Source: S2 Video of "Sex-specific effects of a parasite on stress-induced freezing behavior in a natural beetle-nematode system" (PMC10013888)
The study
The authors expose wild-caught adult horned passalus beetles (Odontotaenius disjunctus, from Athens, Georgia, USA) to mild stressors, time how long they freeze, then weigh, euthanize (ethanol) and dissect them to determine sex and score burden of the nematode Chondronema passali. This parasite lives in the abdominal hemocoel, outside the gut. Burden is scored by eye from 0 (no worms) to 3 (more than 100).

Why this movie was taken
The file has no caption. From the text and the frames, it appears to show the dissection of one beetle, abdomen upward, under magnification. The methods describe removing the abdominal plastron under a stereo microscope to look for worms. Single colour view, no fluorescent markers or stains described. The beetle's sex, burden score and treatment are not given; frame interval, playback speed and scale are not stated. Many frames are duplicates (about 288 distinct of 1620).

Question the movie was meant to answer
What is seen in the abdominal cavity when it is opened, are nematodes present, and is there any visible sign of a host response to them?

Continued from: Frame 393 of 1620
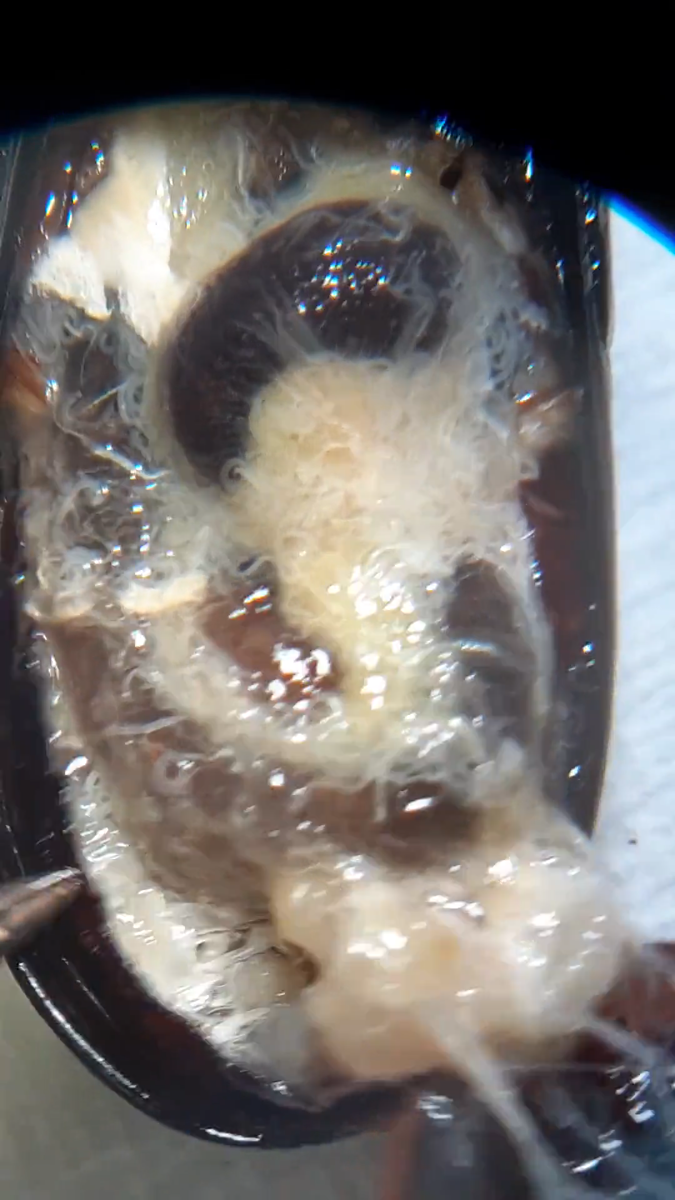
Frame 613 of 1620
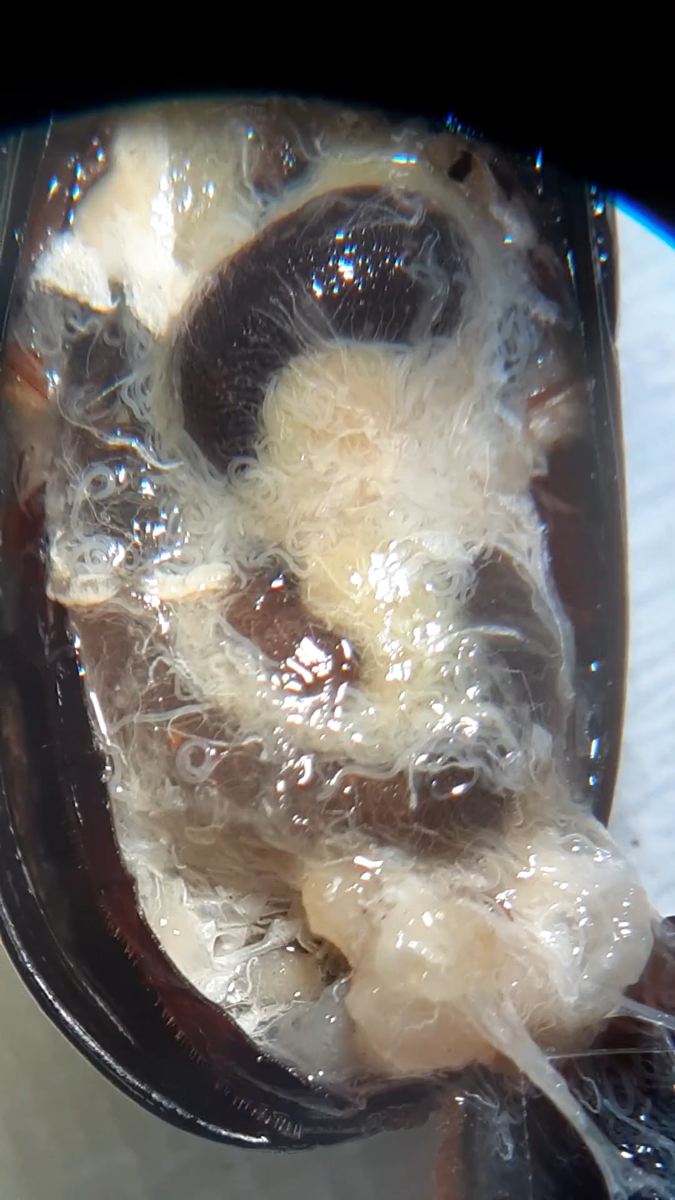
At least one of the threads in the beetle's hemocoel is now bending on its own, so it is almost certainly a living nematode, very probably *C. passali*. In the wet hollow on the beetle's right flank, beside the front gut loop, a smooth, thick body first forms an open hook. With no instrument near it, its free limb swings slowly back toward the flank, mostly in the second half of the interval, and closes the hook. Branching tracheae beside it, the gut wall and the posterior lobes stay put, so carcass drift or a draining film cannot explain this. Nematodes generally bend by shortening longitudinal muscle against a pressurized body cavity, which suits such smooth curving.

The flat coil, its orange fleck and the threads near it hold their shapes, so movement is patchy: some worms may be resting, chilled by ethanol or dead.

The right abdominal wall completes its inward recoil soon after the forceps release it, uncovering the dark inner face of the rim, and then stays put. Sharper focus shows several more closed coils forward along the right side. Most beetles have only four or six Malpighian tubules [PMC12018526], so this many loose, coiling threads is hard to explain without worms. Beside the lobes, one grey-centred spot now looks like an angular gap between white strands, weakening the spiracle reading. No thread is enclosed in dark material.

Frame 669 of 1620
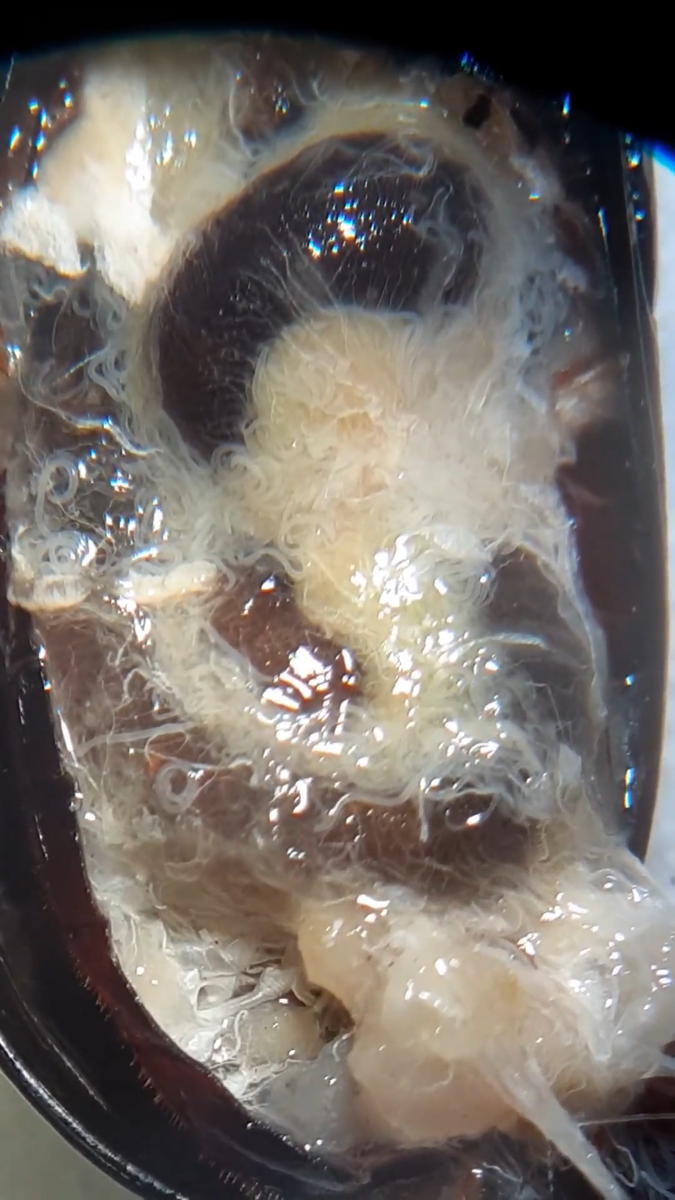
The living nematode on the beetle's right flank keeps bending: its hook beside the front gut loop closes into a complete ring while the tracheae touching it and the flat coil hold still. Much of this happens before the view begins to zoom in, and the later enlargement is optical, not swelling. The organs themselves show no peristalsis.

The closer view shows the cream mass fraying at its edge into separate, smooth, curled threads, some lying over the front gut loop. Loose threads there favour packed worms, but the core could still be gut wall: in a related scarab beetle, the outer midgut surface is covered in regenerative crypts with tracheae between them [PMC12018526], so the mass may be crypts with worms tangled around them.

Beside that loop, on the beetle's left, a pale meshwork has dark gaps that look like shadow between strands rather than melanin. The reddish-brown bands on the left body wall have a rough counterpart on the right, which suits normal cuticle or muscle better than a host response. No thread appears encapsulated, and the moving worm is pale and free of dark material.

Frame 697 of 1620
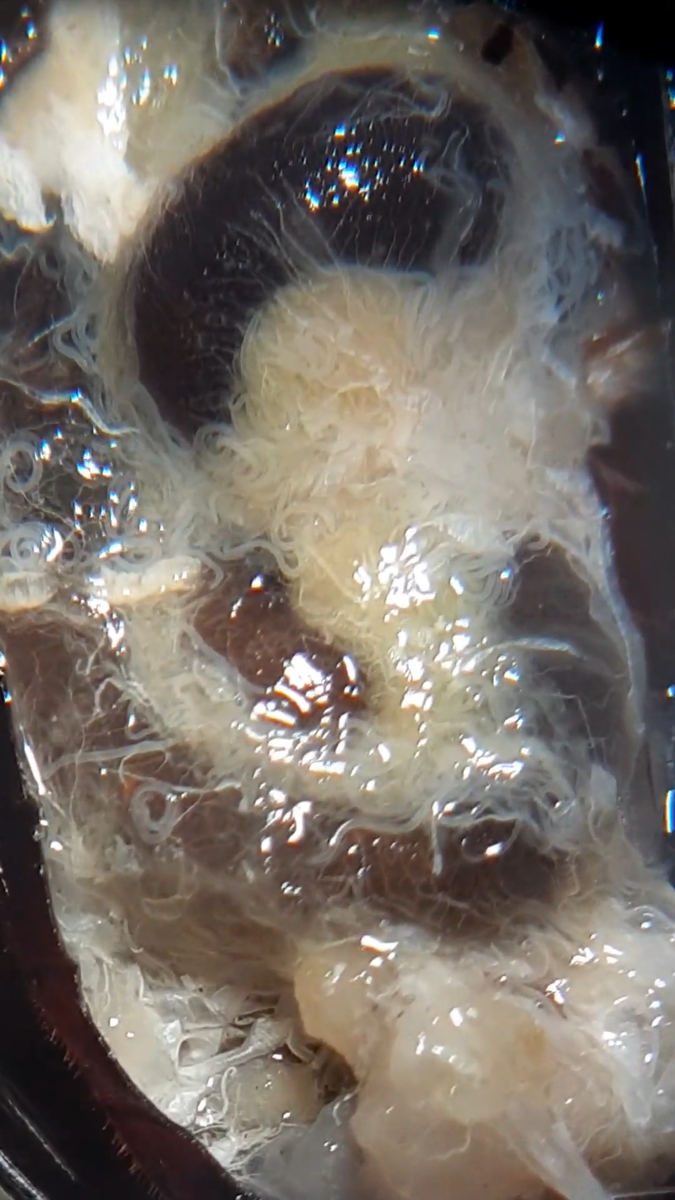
The nematodes show no clear new bending in this short interval. The flank worm beside the front gut loop keeps the ring it has just closed, and the gut loops, cream mass, coils and posterior lobes enlarge together as the view keeps zooming in. The coil near the right wall keeps its place beside the orange fleck. The earlier bending was slow, so stillness here does not show that these worms are dead.

The closer view does help separate tissue types. The right-side coil is translucent, smooth and even in width, as expected of a fluid-filled nematode body, although Malpighian tubules can look similar. The strands beside the posterior lobes are whiter, straighter and uneven, and one widens into a frayed end. They are more likely torn muscle or air-filled tracheae than *C. passali*. A thin curled thread lying on the cream body there could be a worm or a loose trachea.

No coil or thread is ringed by dark material, so melanized encapsulation remains unseen at this surface.

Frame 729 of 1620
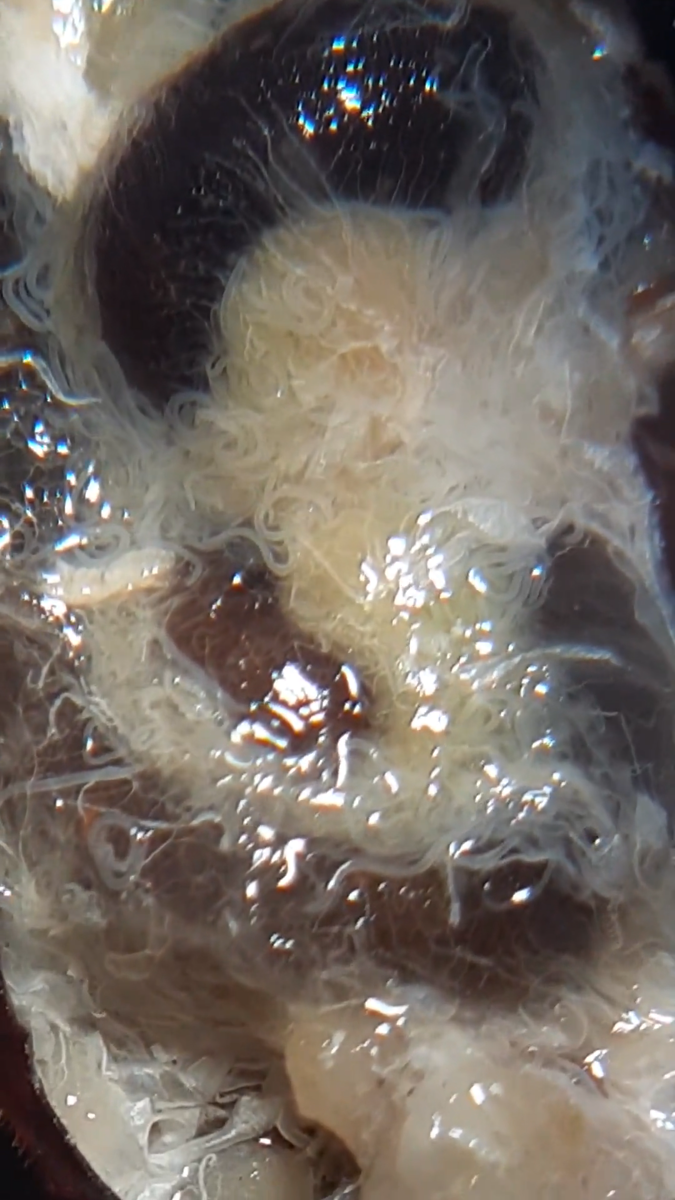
The beetle's viscera remain inert, with no peristalsis, and no worm clearly changes shape as organs and coils enlarge together with the zoom. The worm seen bending on the right flank is leaving the view, so this interval says little about how many others are alive.

The closer view strengthens the case for packed worms. Over the rounded front of the cream mass, threads now resolve as smooth, overlapping loops of even width, looser than an ordered gut wall would suggest. A deeper core of midgut crypts remains possible. Fine, straighter strands fan from the mass across the front gut loop and are probably tracheae, a different class of thread from the curls.

On the beetle's right, a short body between the two gut loops is thicker, opaque and ribbed. It is more likely torn muscle, fat body or a tracheal trunk than one of these worms.

The orange fleck lies where thin strands meet beside the right-side coil, which itself stays pale. It is therefore probably host tissue or debris, and encapsulation remains unseen.

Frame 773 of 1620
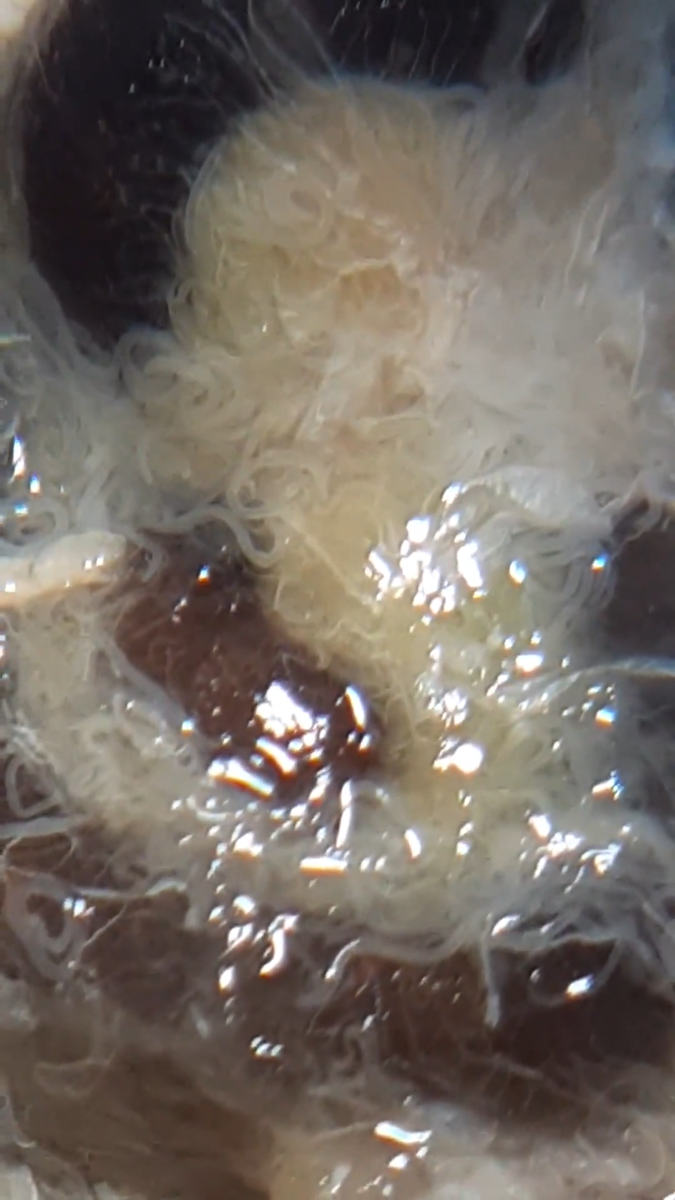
The beetle's organs show no movement of their own, and no nematode clearly bends while gut loops, cream mass and coils enlarge together. Slow bending like that seen earlier on the right flank could be missed in so short an interval, so these worms may be alive, resting or dead.

The loose threads over the last gut loop are not all alike. A hairpin curl is smooth and even in width, as expected of a worm. Beside it, a straighter thread ends in a blunt, slightly swollen tip and keeps its angle throughout; that end suits a torn trachea or tubule at least as well as a tapering nematode, though a fluid droplet could thicken it.

The pale, yellowish band continues from the cream mass in an arc around the inner gut loop. Such a continuous course suggests a tubular host organ, perhaps crypt-bearing midgut, beneath the curls, so the mass is probably not worms alone and its bulk could exaggerate burden. The orange-tinted hollow at its centre looks like deeper tissue rather than melanin, and no curl is encapsulated.

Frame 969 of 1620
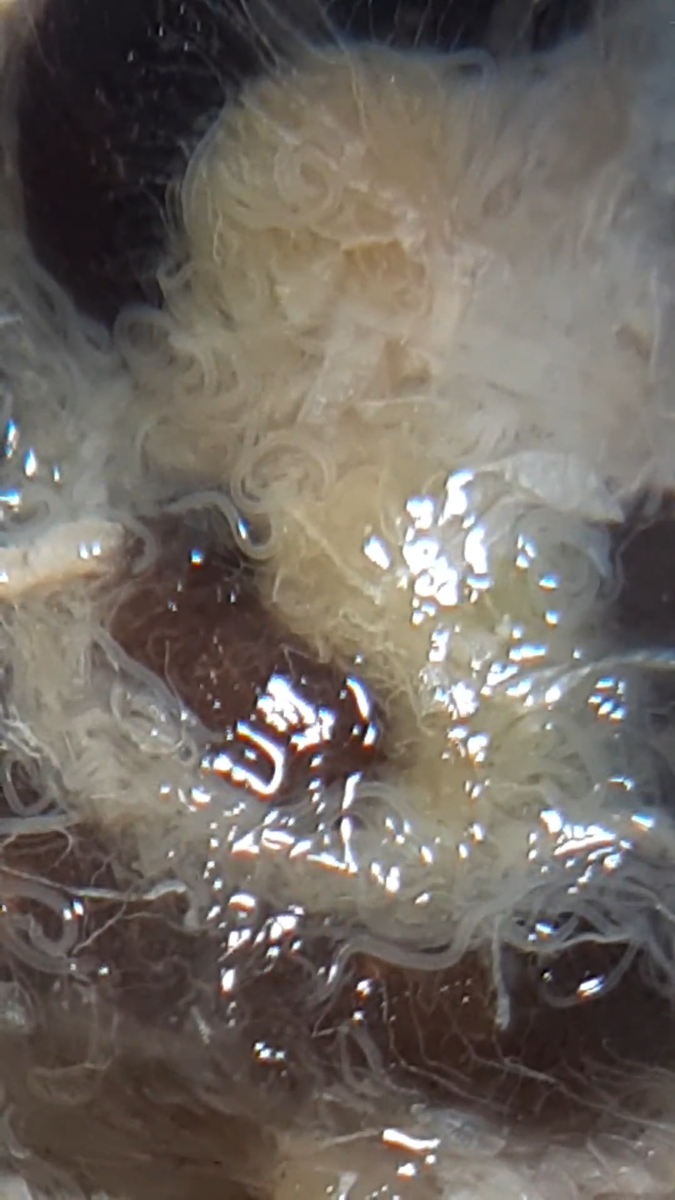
Several nematodes are now bending among gut tissue that holds still. On the last gut loop, a thin, folded thread opens its hairpin until its two limbs lie straighter, and the trailing end of a thicker S-shaped body draws in toward the pale band. On the cream mass, a thread lying across a ring withdraws from it and curls down into the neighbouring tangle. The blunt-ended thread, the branching tracheae on the gut wall and the curls on the front gut loop all keep their places, so neither drift nor sharper focus explains these changes. Reflections on the inner gut loop also bend and split, but drying or draining fluid could do that, so they prove little.

Several spirals show even, translucent bodies without branches, strengthening the case for many free-lying *C. passali*. A long, smooth body winding between the cream mass and the inner gut loop mostly keeps its bends, so not every thread is active. On the last gut loop, finer branching lines fit tracheae, and the stationary blunt-ended thread is probably host tissue. No curl is enclosed in melanized material, although this cannot exclude hemocyte responses invisible at this scale.

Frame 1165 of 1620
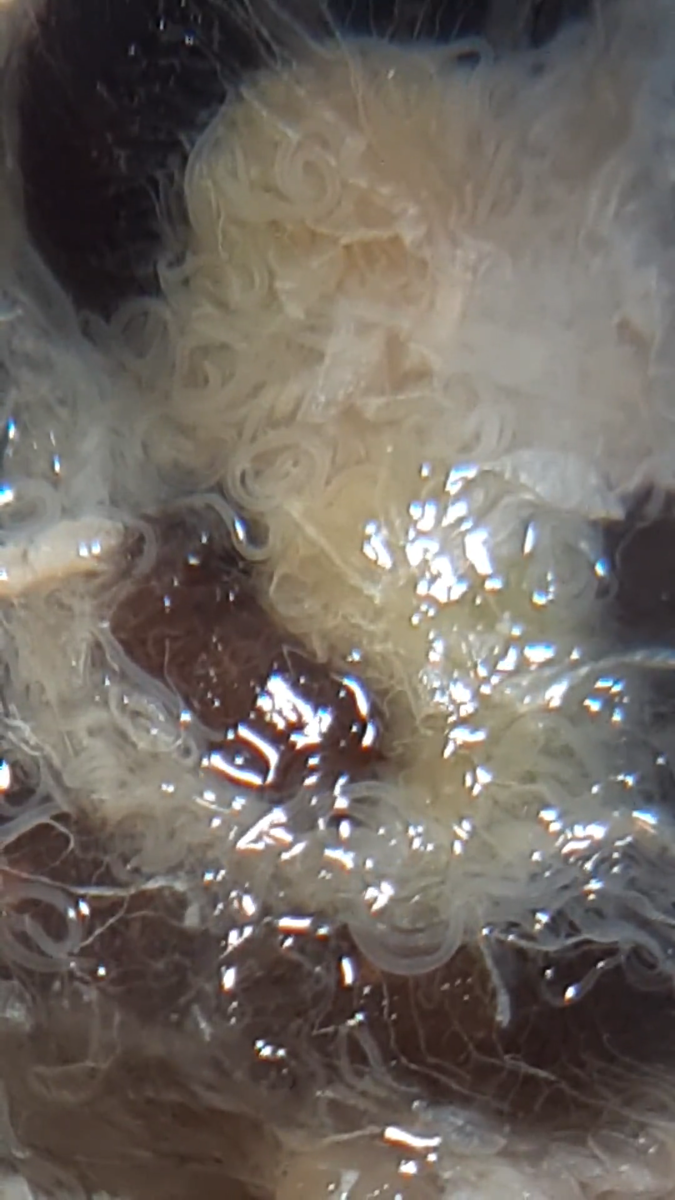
The nematodes in the beetle's hemocoel now make their clearest bends. At the edge of the pale band over the last gut loop, the smooth S-shaped body draws into a tight U, which then broadens as similar bodies come to lie parallel inside it. On the beetle's left of the blunt-ended thread, a second body narrows from a broad, shallow arc into a hook late in the interval, and on the cream mass a third winds its end inward, starting a spiral. The tracheae on the gut wall stay put and the blunt-ended thread only tilts slightly, probably nudged by the U-shaped worm beside it, so carcass drift or draining fluid cannot explain these changes.

Bending at several separate places, each with its own timing, suits independent animals rather than recoil of one host tissue. Given the site, these are very probably *C. passali*, which earlier work describes as the only worm parasite of this beetle's abdominal cavity [PMC4382113]. They have outlasted their host's euthanasia.

Reflections change on bare gut too, so alone they prove little. The moving bodies are pale and free of melanin, showing no visible encapsulation.

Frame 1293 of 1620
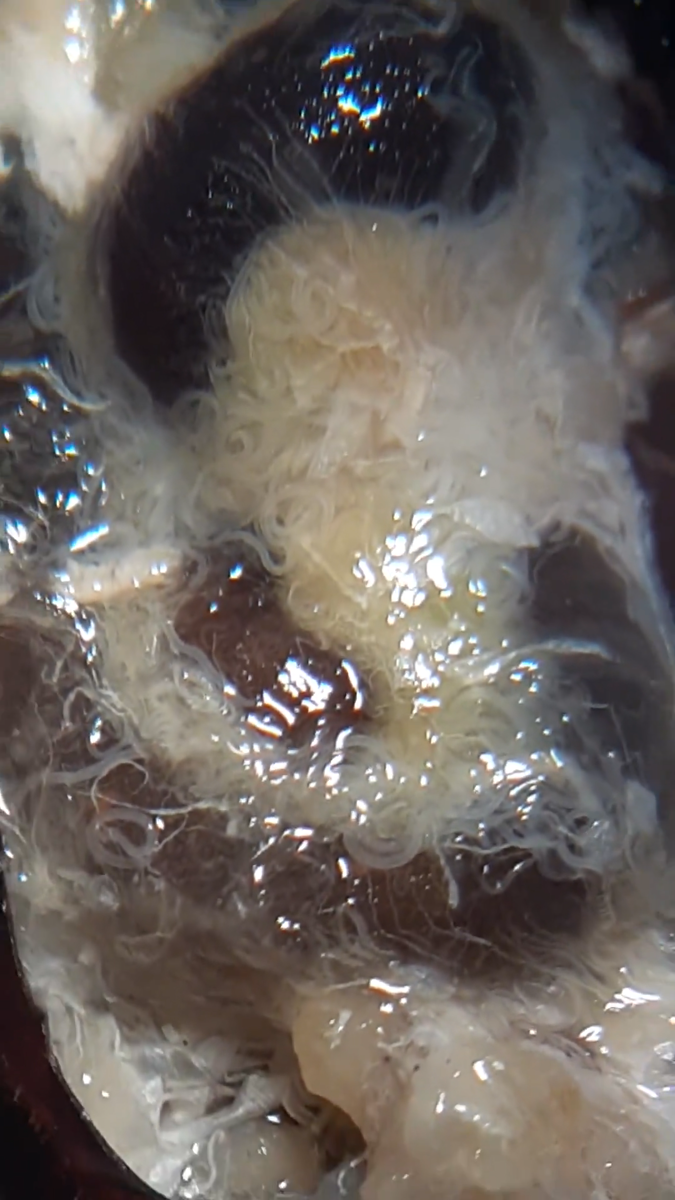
The nematodes go on bending, but more gently. On the cream mass, the coiling body winds its end further inward, tightening its spiral. Over the last gut loop, on the beetle's left of the blunt-ended thread, the body already drawn into a hook rounds its bend a little more as its glints fade, and then keeps it while the view zooms out. The nested bodies in the U adjust only slightly, and the blunt-ended thread and wall tracheae hold their places, so whole-carcass movement does not explain these changes.

The wider view shows similar curls from the front gut loop to the last, concentrated on the cream mass and pale band. The visible gut wall looks unbroken, which fits *C. passali* lying outside it. So many curls suggest a heavy burden, plausibly the top score; earlier work reports hundreds to thousands of these worms in some beetles [PMC5746793]. Overlap prevents a count and crypts may still form the core. No worm is visibly encapsulated or darkened, although subtler immune responses cannot be seen here.

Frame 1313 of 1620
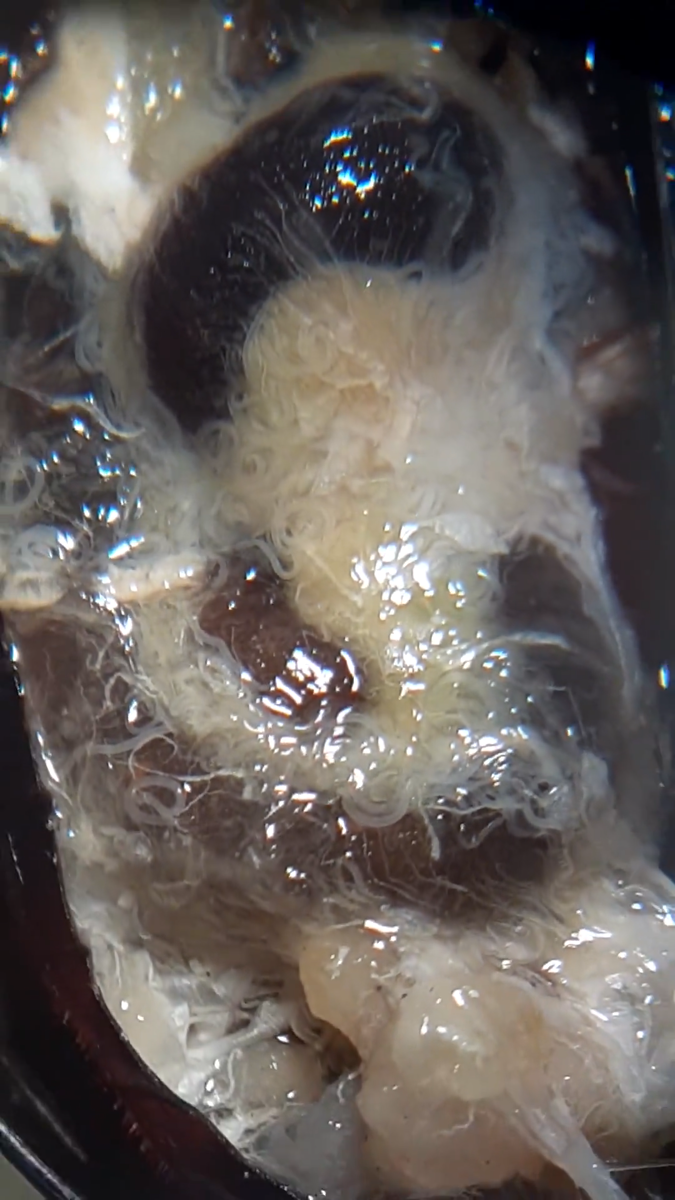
The nematodes make no clear new movement in this short interval. The nested bodies in the U, the hook on the last gut loop and the flat coil near the beetle's right wall all keep their outlines as the view zooms out. This doesn't contradict the earlier bending, since slow or intermittent movement would easily be missed here.

The wider view shows where the probable *C. passali* lie: densest on the cream mass and pale band, looser along the gut and right flank, and sparse on the exposed face of the posterior lobes. They may gather near the gut, perhaps for nutrients, but dissection and draining hemolymph could also have moved them. A smooth curled thread on the rounded body beside the lobes could be another worm, whereas the straight white strands crossing that corner still fit host muscle or tracheae.

No worm in the widened view is visibly encapsulated in dark material.

